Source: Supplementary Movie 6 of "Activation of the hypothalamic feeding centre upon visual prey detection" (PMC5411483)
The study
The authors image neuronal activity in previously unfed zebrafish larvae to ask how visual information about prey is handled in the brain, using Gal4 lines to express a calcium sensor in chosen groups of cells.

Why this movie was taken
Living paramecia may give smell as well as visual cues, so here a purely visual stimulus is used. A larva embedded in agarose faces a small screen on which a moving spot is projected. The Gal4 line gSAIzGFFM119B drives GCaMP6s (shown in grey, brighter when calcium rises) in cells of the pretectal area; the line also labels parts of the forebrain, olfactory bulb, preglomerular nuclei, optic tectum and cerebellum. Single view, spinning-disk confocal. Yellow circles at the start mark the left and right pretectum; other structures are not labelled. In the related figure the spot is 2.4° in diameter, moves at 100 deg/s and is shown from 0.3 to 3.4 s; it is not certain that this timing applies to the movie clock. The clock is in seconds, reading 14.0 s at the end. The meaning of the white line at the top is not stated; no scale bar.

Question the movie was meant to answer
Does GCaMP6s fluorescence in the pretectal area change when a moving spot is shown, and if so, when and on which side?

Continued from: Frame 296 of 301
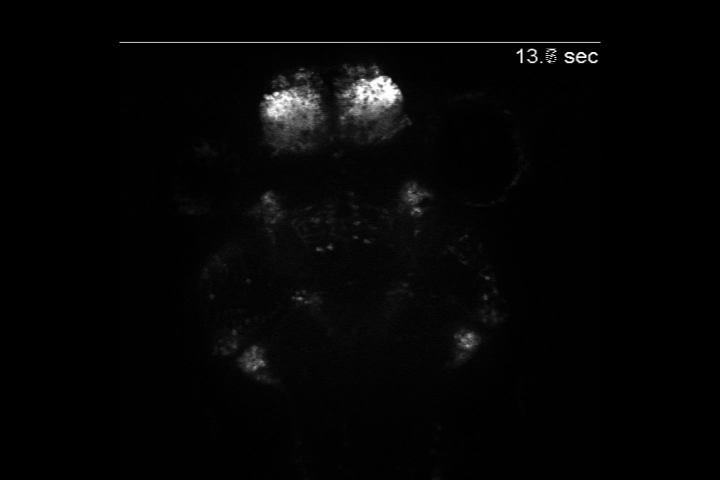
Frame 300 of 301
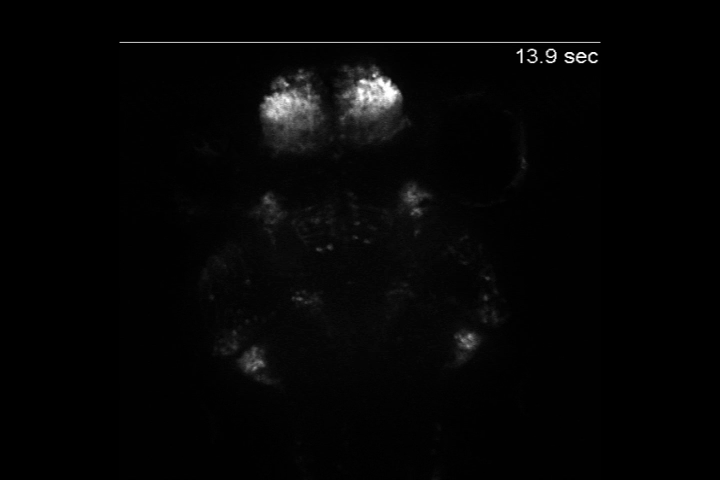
The larva's head probably shifts once more, back toward the view it held from 12.0 to 13.4 s, and the pretectal neurons again show no burst. After holding steady until about 13.8 s, the forebrain fronts abruptly lose many of their small dark holes and the rear halves smooth out. The rim of the eye opposite the spot's entry side brightens along its outer segment, while the other eye's patches fade. The previous view thus lasted only about 0.3 s. Switching between two similar views suggests brief twitches against the agarose, perhaps with eye rotation.

The cerebellar clusters stay at the raised level reached after 13.3 s and do not follow these back-and-forth changes of view, which supports reading their rise as calcium rather than as a shift of plane. It also favours active movement by the larva over a stage shift.

Both pretecta keep their overall GCaMP6s level, so the movement near 13.5 s produced no strong burst within about 0.4 s; a response to this newest shift could not yet show. The clearest pretectal rises in this single trial therefore remain those during the spot's passage, earlier and stronger opposite its entry side, slightly later on that side.

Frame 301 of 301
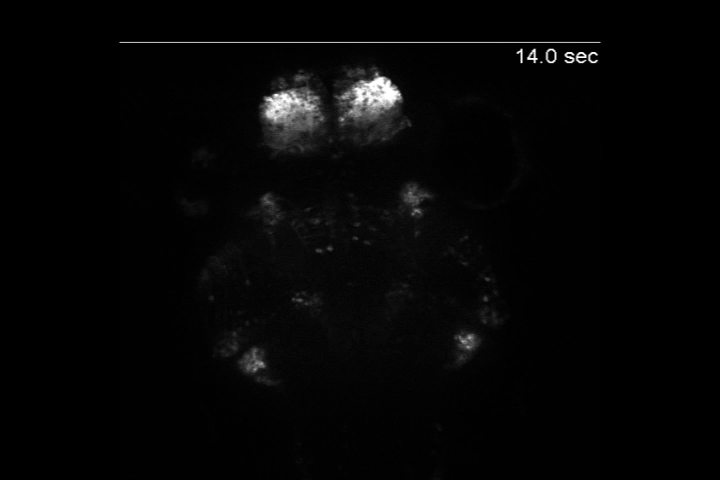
The larva's head probably flips back within 0.1 s toward the view it held from about 13.5 to 13.8 s, with no pretectal burst. The forebrain fronts regain their many small dark holes, probably unlabelled nuclei, and the distinct cells at their front edges dim. Meanwhile the rim of the eye opposite the spot's entry side fades and patches return in the other eye. GCaMP6s decays too slowly to dim cells this fast, so a change of plane explains it better than activity. Quick alternation between two views fits repeated twitches or eye movements pulling on the head. The whole brain also slips slightly tailward, so the small extra brightness of the cerebellar clusters here may partly reflect the new plane.

Both pretecta keep their outline and GCaMP6s level. The rear pair opposite the entry side is still lit ten seconds after the spot left, but it was also lit before the spot, so its remaining glow is probably resting firing or strong expression. Any response to these last shifts would fall after the movie ends. This single trial supports a spot-linked pretectal response, but cannot show how reliable it is.

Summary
Crossed retinal axons carry each eye's view to the opposite side of the brain, and GCaMP6s reports firing with a lag and fades slowly. Both pretecta had a flat resting glow before the spot, which was drawn from 0.9 to 3.9 s. The pretectum opposite its entry side began to rise at about 0.8 s, reached half its rise at about 1.5 s and peaked near 2.7-3.0 s at almost three times baseline. The entry-side pretectum rose weakly from about 1 s, reached half at about 1.9 s and peaked near 2.9 s at about 2.6 times baseline. The adjoining probable front tectum climbed steeply from about 2.1 to 2.8 s. These signals began to fade while the spot was still crossing and halved by about 7 s. Near 4.0 s, when the screen area turned white, a rear pretectal pair, a matching cell on the other side and a tectal cell brightened. Four cells between the pretecta, already fading, dimmed further and recovered after the screen went black at 9.0 s. Abrupt shifts near 7.1-7.4, 12.0, 13.4 and 13.9-14.0 s brought no pretectal burst. The cerebellar clusters rose after those near 7.1, 12.0 and 13.4 s.

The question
Yes: pretectal GCaMP6s fluorescence rises on both sides while the spot moves, earlier and more strongly opposite its entry side (about 2.1 times baseline by 1.7 s, frame 116) than on the entry side (about 1.5 times then, 2.2 times by 2.2 s, frame 124). The half-rises are only about 0.3 s apart, and the entry side starts before the spot reaches the midline, so the two pretecta overlap rather than take strict turns. Nearby labelled cells that do not brighten, and a forebrain gain of less than a quarter, make a focus or brightness change an unlikely cause. The answer is clear for this trial, but it is one trial with no reverse-direction or no-spot control. It cannot show whether pretectal cells prefer small spots, or which eye drove each side. The first rise slightly precedes the drawn spot, so true response delays cannot be measured.

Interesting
First, the front tectum responded on the opposite side early and on the entry side as the spot crossed the midline. This could reflect a map of visual space, or pretectal axons entering the tectum. The rises are certain; their source is not. Reversing the spot should switch sides, and tectum-specific GCaMP6s or covering one eye would separate the sources.

Second, small groups of cells seem to report light level: some brightened near white onset, and four others recovered in darkness. Three changes (the first spot rise, the rear pair's rise and the four cells' recovery) came 0.1-0.3 s before the drawn event, which suggests that the drawing lags. Confidence in real light responses is moderate, because there was one white period and the four cells had begun fading before it. Repeated light steps without a spot would test this.

Third, the cerebellar clusters brightened gradually, by up to about a fifth, after sudden shifts of the head view. In another movie from this study the marked cerebellum rises sharply with eye convergence, while in one without convergence it changes little. Movement-related firing is therefore likely, though the type of movement is unknown. Simultaneous eye and tail video with volumetric imaging would test it.

